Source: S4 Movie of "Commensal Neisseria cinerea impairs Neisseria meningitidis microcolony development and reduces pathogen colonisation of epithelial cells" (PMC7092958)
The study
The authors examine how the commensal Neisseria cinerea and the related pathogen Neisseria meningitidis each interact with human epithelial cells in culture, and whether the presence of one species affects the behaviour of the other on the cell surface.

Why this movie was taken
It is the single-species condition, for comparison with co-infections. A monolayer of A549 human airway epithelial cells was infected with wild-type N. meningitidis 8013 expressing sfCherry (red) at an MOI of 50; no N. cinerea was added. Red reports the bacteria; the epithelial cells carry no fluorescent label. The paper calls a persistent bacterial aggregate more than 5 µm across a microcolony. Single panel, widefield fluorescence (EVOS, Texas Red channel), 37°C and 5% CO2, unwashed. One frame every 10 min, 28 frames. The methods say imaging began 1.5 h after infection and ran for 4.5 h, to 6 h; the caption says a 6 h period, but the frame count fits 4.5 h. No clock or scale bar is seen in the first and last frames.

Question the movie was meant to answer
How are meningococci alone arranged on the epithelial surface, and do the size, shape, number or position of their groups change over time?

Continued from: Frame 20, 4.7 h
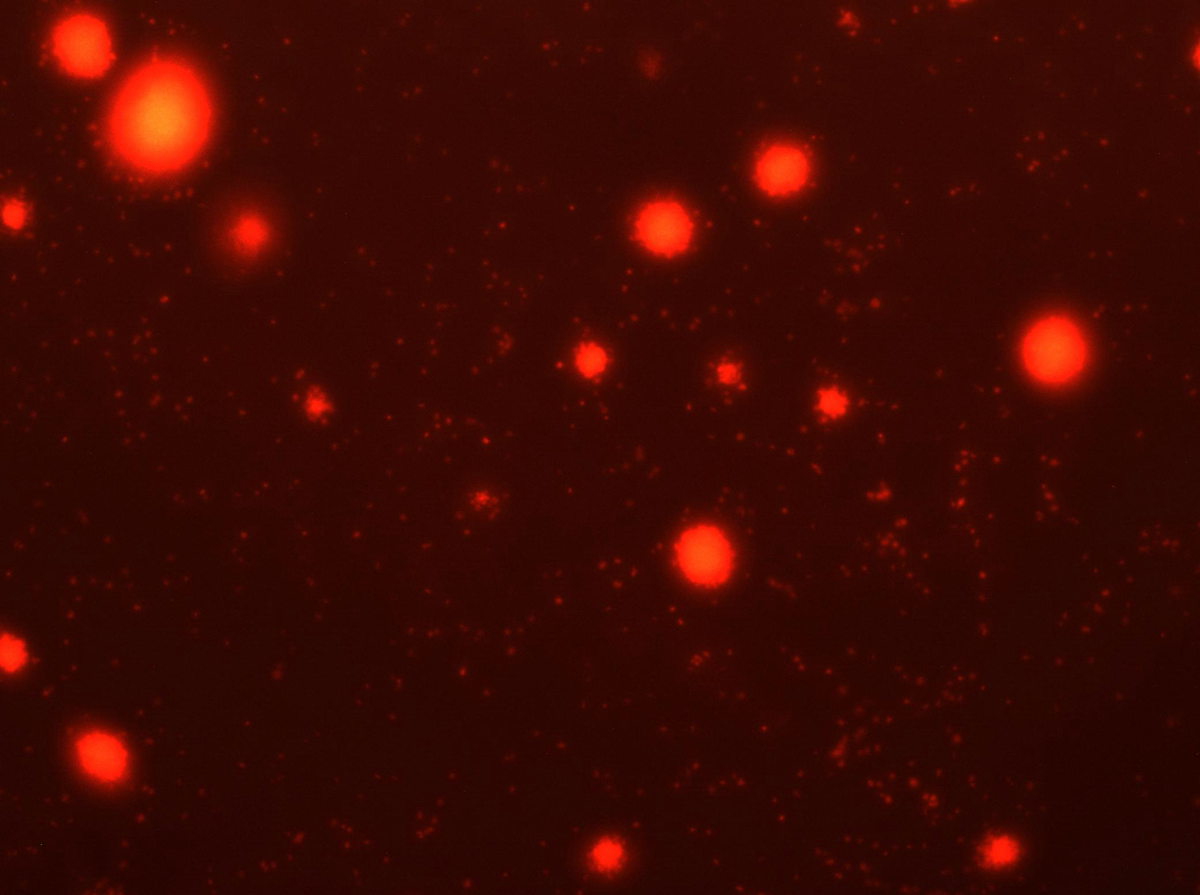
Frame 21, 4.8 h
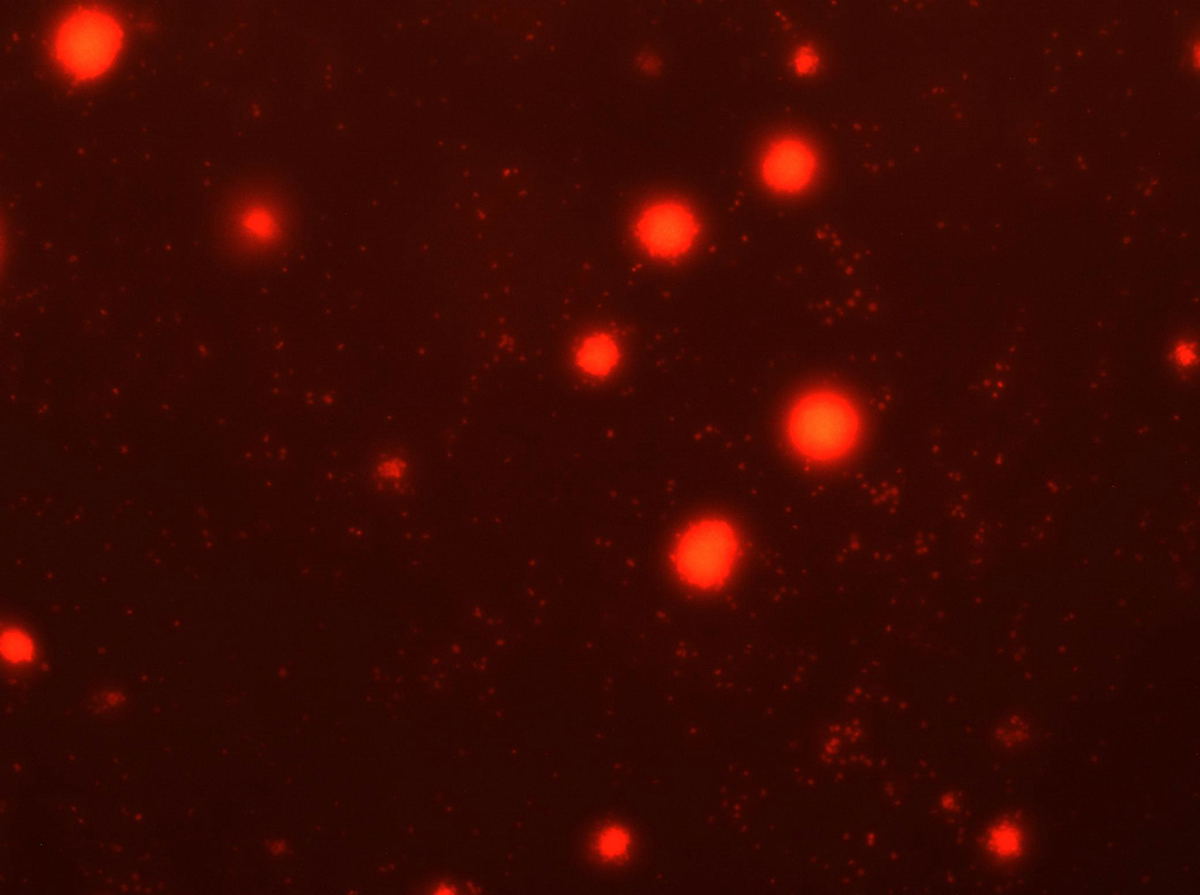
The largest meningococcal mass came close to the corner aggregate without the two becoming one body, so nearness alone does not commit two microcolonies to merge. The mass has gone from its site. The corner aggregate has gained about 40% in light in these ten minutes, too fast for division, so it probably caught a small group or a fragment of the mass, but that is far too little to have absorbed a body nearly three times its brightness. A new glow at the left edge, near where a small cluster has also vanished, may be the rim of the mass leaving the field, so its attachment was probably weak or absent.

A capture is more likely on the right. The large aggregate there has gone, and a similar, slightly larger one now lies far inward, overlapping a small cluster's former site. If it is the same body, it probably drifted in and took up that cluster, though contact was not caught and it may merely cover it. The earlier fused mass also brightened by about a quarter, and the aggregate above it enlarged by more than half in area as a small neighbour vanished, so several held groups caught bacteria at once. The pair above the middle grew much less, so this is not a general brightening.

These held groups keep their places, but the lower-left aggregate has left its site. Local loss therefore reflects transport as well as fusion, and falling aggregate counts need not mean merging.

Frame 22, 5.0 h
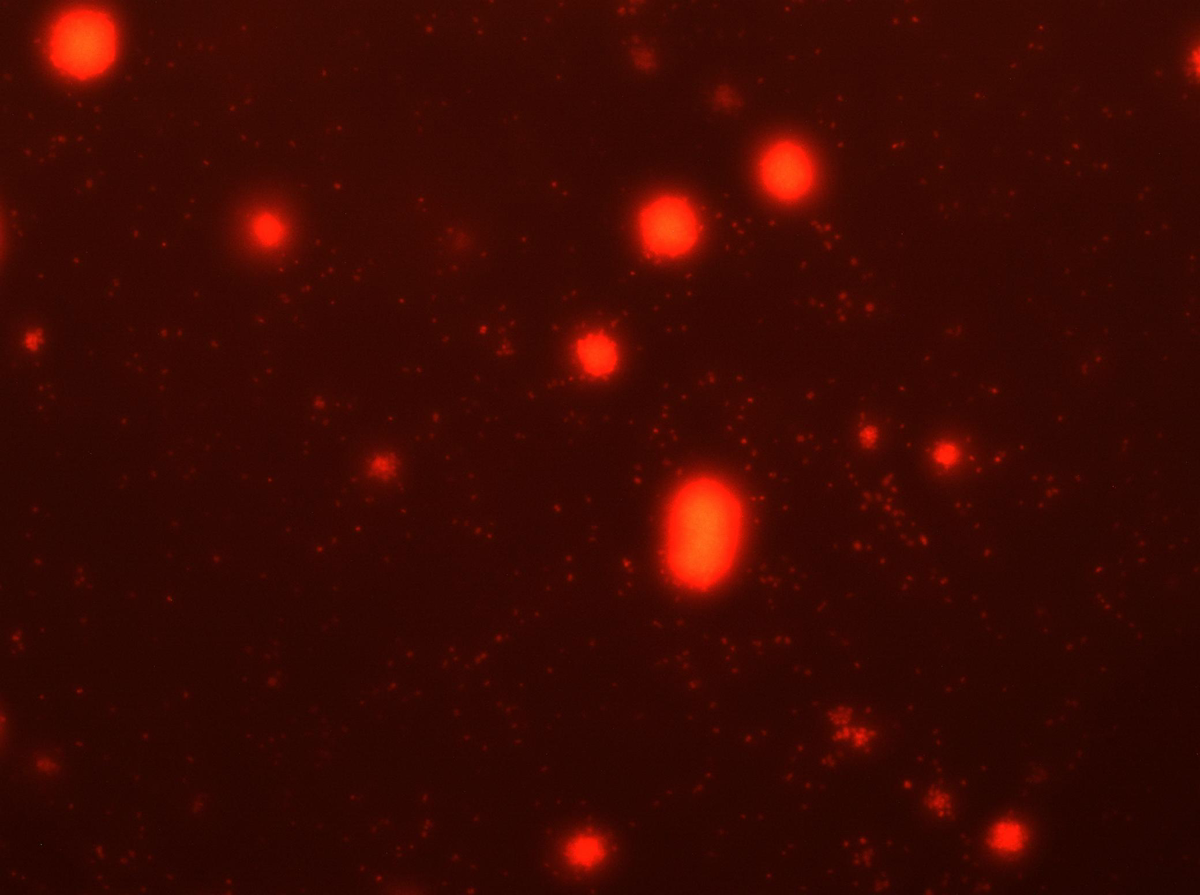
The meningococci have fused two large masses, a free-moving one joining an anchored one. The large mass that had come in from the right has left its place, and the earlier fused mass is now a capsule-shaped body, nearly as wide as the newcomer was and about half as long again. Its area is about four-fifths of the two combined and it gives most of their light, as expected when two thick, rounded bodies pool their volume, so merger explains it and growth does not. Its lower end stays where the anchored mass was and keeps a grainy rim of single bacteria, while the new upper part is smooth, perhaps because it sits higher above the epithelium.

The waist has already filled in, so the bacteria have flowed together within ten minutes, probably by pilus retraction, but have not yet rounded up. The long axis does not follow the line between the former sites, so the newcomer probably docked from above or swung round.

The ground it left holds no bright cluster, only a loose, faint one at its margin, which modestly supports the earlier capture. The pair above the middle hold their sites, while several smaller groups have again gone or appeared.

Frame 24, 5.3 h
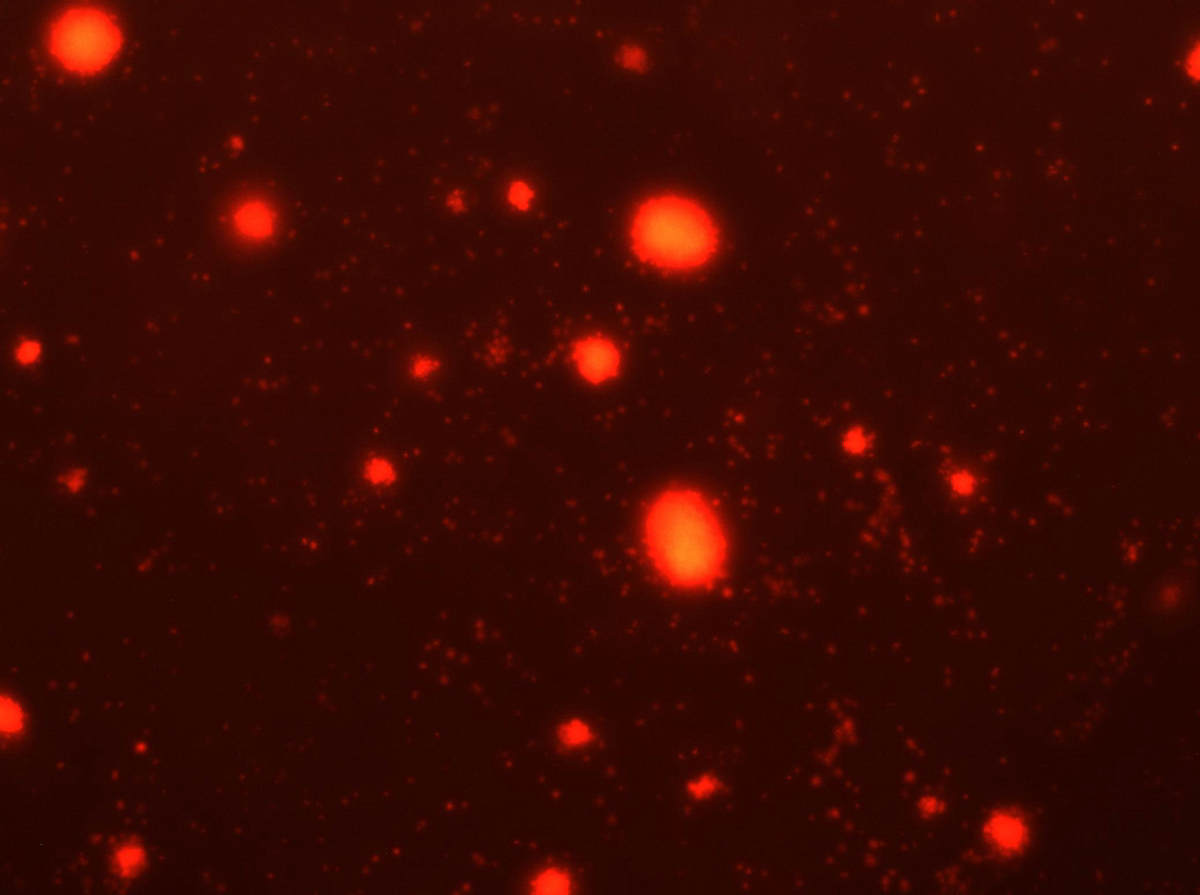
The meningococci have made another large fusion, while the previous one is still relaxing. The microcolony above the middle and its upper-right neighbour, now equal in size, stood close but separate until 5.2 h, by which time the neighbour had moved closer by about a third of its width. By 5.3 h one broad oval occupied almost exactly the first one's site and the neighbour's ground was empty. The oval has about four-fifths of their combined area and nearly nine-tenths of their light, which is what two equal rounded bodies pooling their volume should give, so coalescence by pilus retraction is likely, though contact was not caught. The neighbour's hold probably slipped, letting the better-anchored partner take it in.

The capsule-shaped mass hardly changed by 5.2 h, then became shorter and tilted the other way by 5.3 h. Fluid-like rounding fits, and it takes longer than in the smaller fusion near 3.8 h, as expected if bacteria must rearrange across a larger body.

The small cluster at mid-left compacted and brightened in place, probably by capture. Single bacteria look more numerous, but a sharper focus could explain that.

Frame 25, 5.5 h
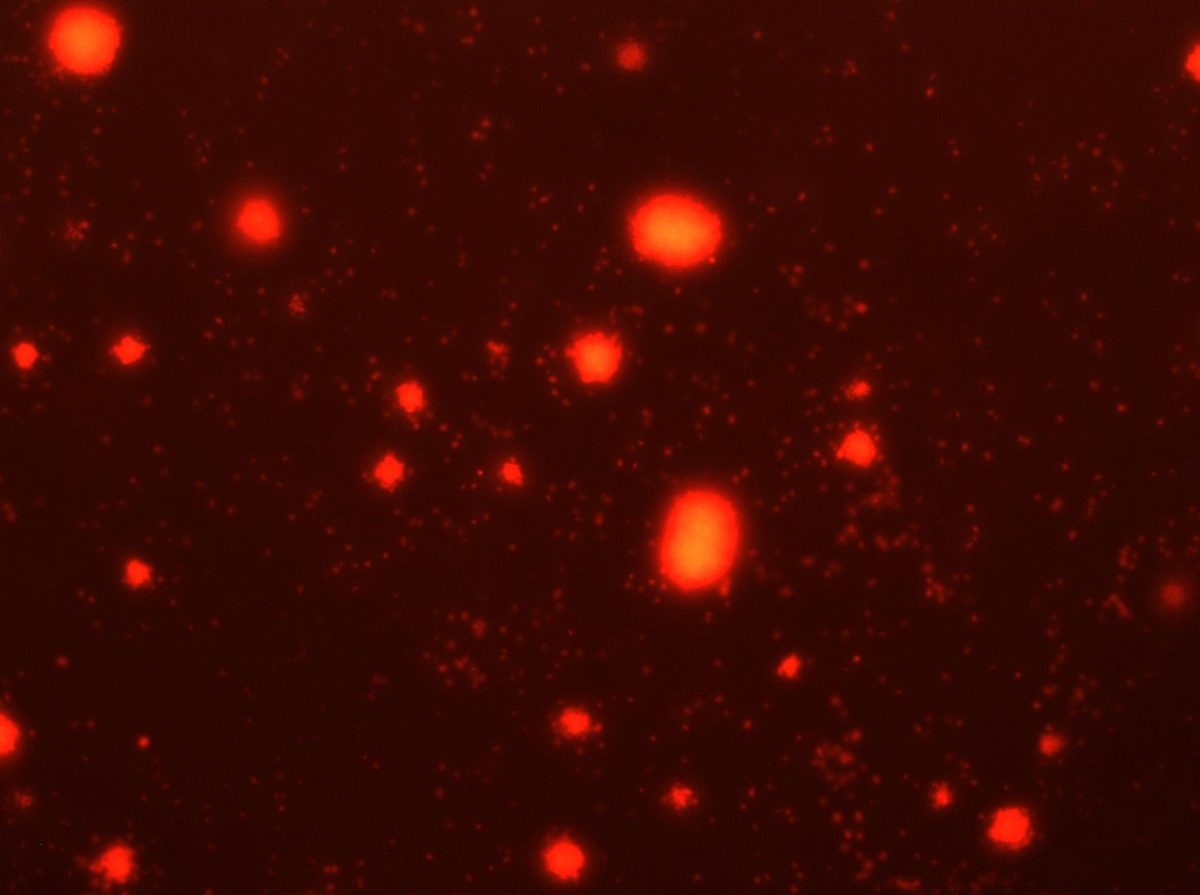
The two large fused meningococcal masses are not rounding up further, and the lower one is rocking. Its upper end has swung to the other side, while its lower end shifted less than half as far, as expected if the originally anchored part still holds the epithelium and the newcomer's part hangs free. Its size and elongation hardly changed, and it keeps the shorter outline it gained at 5.3 h. The mass above the middle also stays put but is slightly more elongated. Adhesion to the host may resist rounding in both, or rearrangement deep inside may be slow.

Smaller groups still trade members. The cluster to the right of the lower mass doubled in light as its nearest bright neighbour vanished. The gain closely matches what that neighbour held, so capture could account for it and division alone could not, though no contact was seen. Two clusters left of the upper mass have gone, and several others have appeared across the layer, so large anchored microcolonies coexist with a mobile population.

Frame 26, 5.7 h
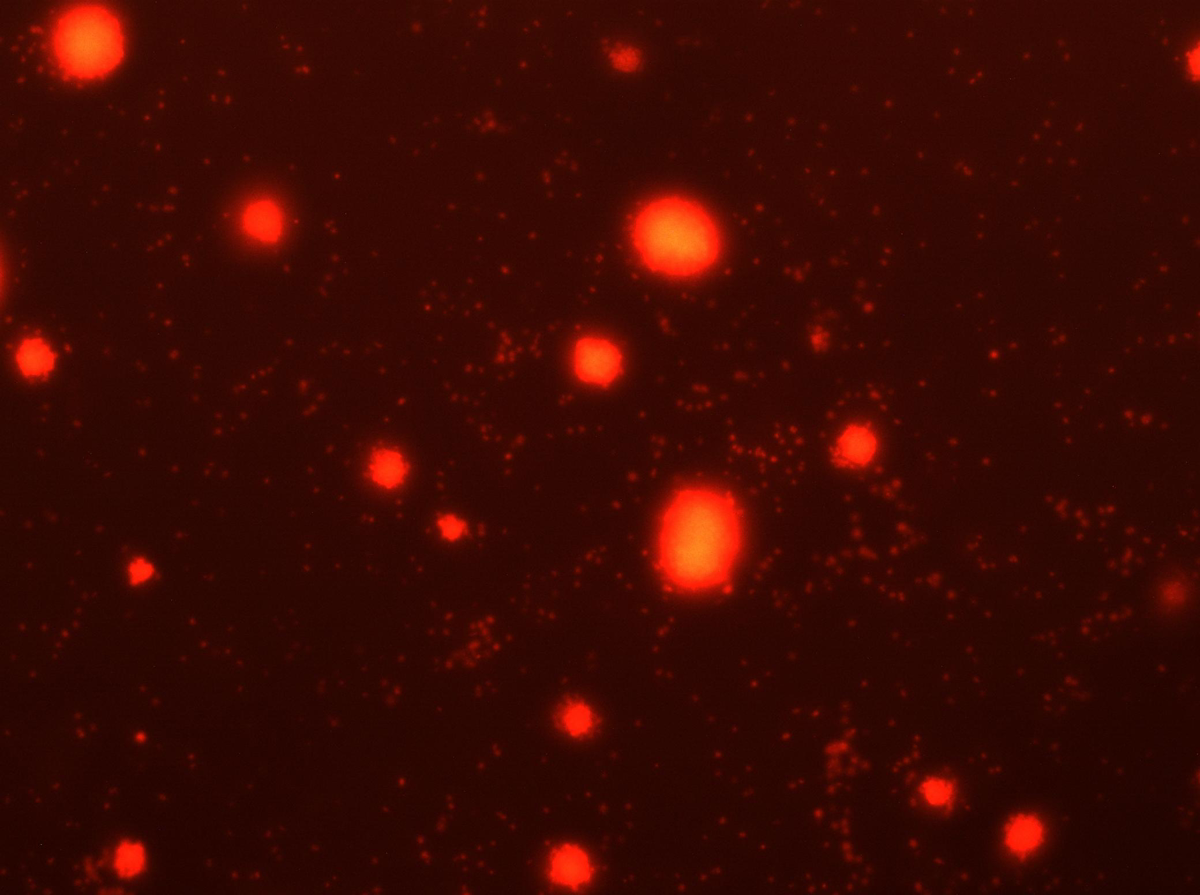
The meningococci are still consolidating, now mostly among the mid-sized groups. In two places on the left, a cluster has gone while its nearest neighbour has enlarged: one of the pair near the left edge, and one of the two between there and the centre. Each enlarged survivor gives the light of the two combined to within about a seventh. Two matched gains and losses in ten minutes suit pilus-driven fusion far better than division, though neither contact was caught. Each survivor stays at or near its own site, so the better-held partner probably takes in the more mobile one.

The large fused masses change little. The one above the middle is still clearly oval, about a sixth longer than wide, so it has only returned to its shape of 5.3 h. The lower mass also remains elongated and now hardly turns. Rounding, if it continues, is slow compared with the ten minutes in which masses join.

Transport continues: the large left-edge aggregate and several small clusters lower down have left their sites, while single bacteria still rearrange across the layer.

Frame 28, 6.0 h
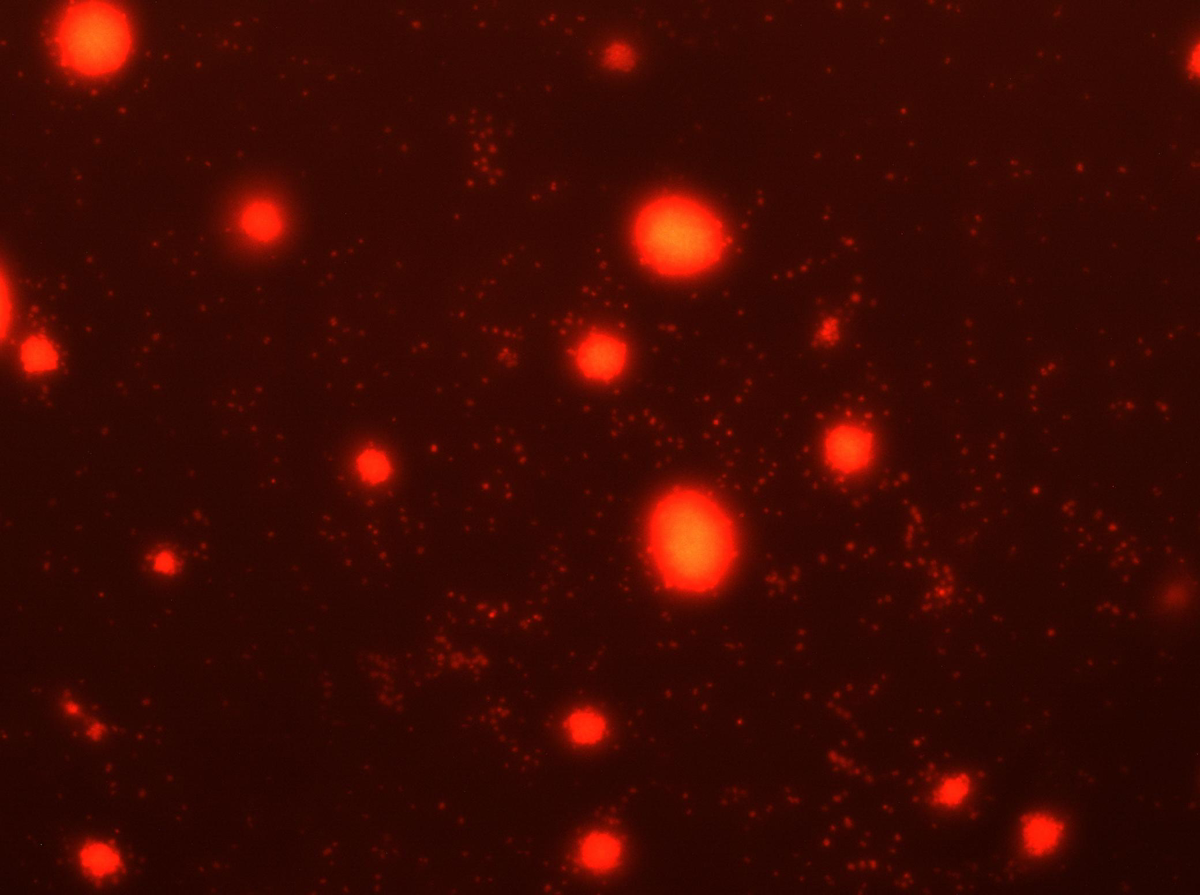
The meningococci end this run with large, held microcolonies that change slowly, while the smaller groups stay mobile and no new large fusion appears. The lower fused mass is slightly broader, tilted and less elongated than at 5.7 h, so it is probably still relaxing. The one above the middle holds its site and stays oval, with no clear further rounding.

The small cluster left of the lower mass vanished by 5.8 h without its nearest neighbour enlarging, so it probably left rather than fused. The cluster to that mass's right became larger and rounder, and its light rose by more than half in 20 minutes, probably by compaction plus capture. Several small groups crept steadily in different directions, which rules out a field shift and suggests slipping holds or moving host cells. A large mass is edging in at the left border.

Meningococci alone therefore built a few large, rounded microcolonies, mainly by capture and probable fusion, beside scattered bacteria that persisted to the end.

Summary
*N. meningitidis*, alone on A549 cells, behaves as a mobile pool exchanging bacteria with aggregates that sometimes hold their place. In other work, retractile type IV pili supply attachment, cell-to-cell pulling and crawling, and microcolonies of the related gonococcus crawl together and fuse into dense spheres [PMC5142622]. At 1.5 h hundreds of tiny sfCherry-bearing points and about eight compact aggregates were present, and most of these proved mobile. From about 1.8 to 2.8 h, held groups brightened faster than division allows, probably by capturing passing bacteria. From 2.8 to 3.5 h some growth was slow enough for division to explain nearly all of it. Probable fusions followed near 3.8 h (two lower aggregates), by 4.5 h (the upper-edge microcolony and a small group), by 5.0 h (a mobile mass joining the earlier fused one) and by 5.3 h (the pair above the middle). In the clearest cases the product's light matched its partners' to within about a fifth. The lower of the last two products rounded slowly and incompletely through 6.0 h; the upper stayed oval. Some large masses slipped away, whereas the smaller aggregate between the two big fused masses grew where it was. Scattered bacteria persisted throughout.

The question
The movie answers it partly. Meningococci alone form rounded, compact aggregates amid scattered bacteria. Aggregates enlarge markedly (1.5, 2.8 and 4.7 h), merge into ovals (5.0 and 5.3 h) and move, though several sites persist from 2.8 to 6.0 h. Compact groups rise from about eight to about twenty, so merging does not reduce their number. The largest behave as microcolonies, but without a scale bar the 5 µm threshold cannot be checked. Unlabelled host cells, unwashed bacteria and ten-minute sampling leave attachment and the moment of contact uncertain. This field alone cannot show any effect of *N. cinerea*. In the paper's co-infection movie with wild-type *N. cinerea*, meningococcal aggregates keep their sites more often (about 86% per ten minutes from 3.2 h, against 66% here), but that compares one field with one field.

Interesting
1. The 5.0 and 5.3 h fusions stay oval for 40 minutes or more, whereas the 3.8 h fusion was nearly round within about ten. Size, internal viscosity or host adhesion could slow relaxation. However, the earlier partners were unequal, the smaller giving about a third of the larger one's light, so that merger would start less elongated. I am moderately sure of the difference, not the cause. Fast confocal imaging of size-matched fusions on cells and on inert surfaces, with a *pilT* mutant lacking retraction, would help.

2. Hold does not follow size: the huge 4.7 h mass had left by 4.8 h, while smaller groups stayed. Local host contacts may matter more than bulk. The displacement is fairly sure, its cause is not. Labelling host membranes and cortical plaques, then applying controlled flow, would test this.

3. Single bacteria remain in loose patches near large microcolonies at 6.0 h, and almost none keeps its place over ten minutes. In the paper's co-infection with non-piliated *N. cinerea*, about a fifth of the single non-piliated bacteria do, so pilus-driven crawling may move meningococci, though species differs too. The patches could be new arrivals, a less aggregative subset, or bacteria shed from aggregates; lactate from host cells triggers dispersal in other work [PMC5383330]. Their presence is clear, their origin a guess. Photoconverting one microcolony and staining pili on scattered cells would separate these.

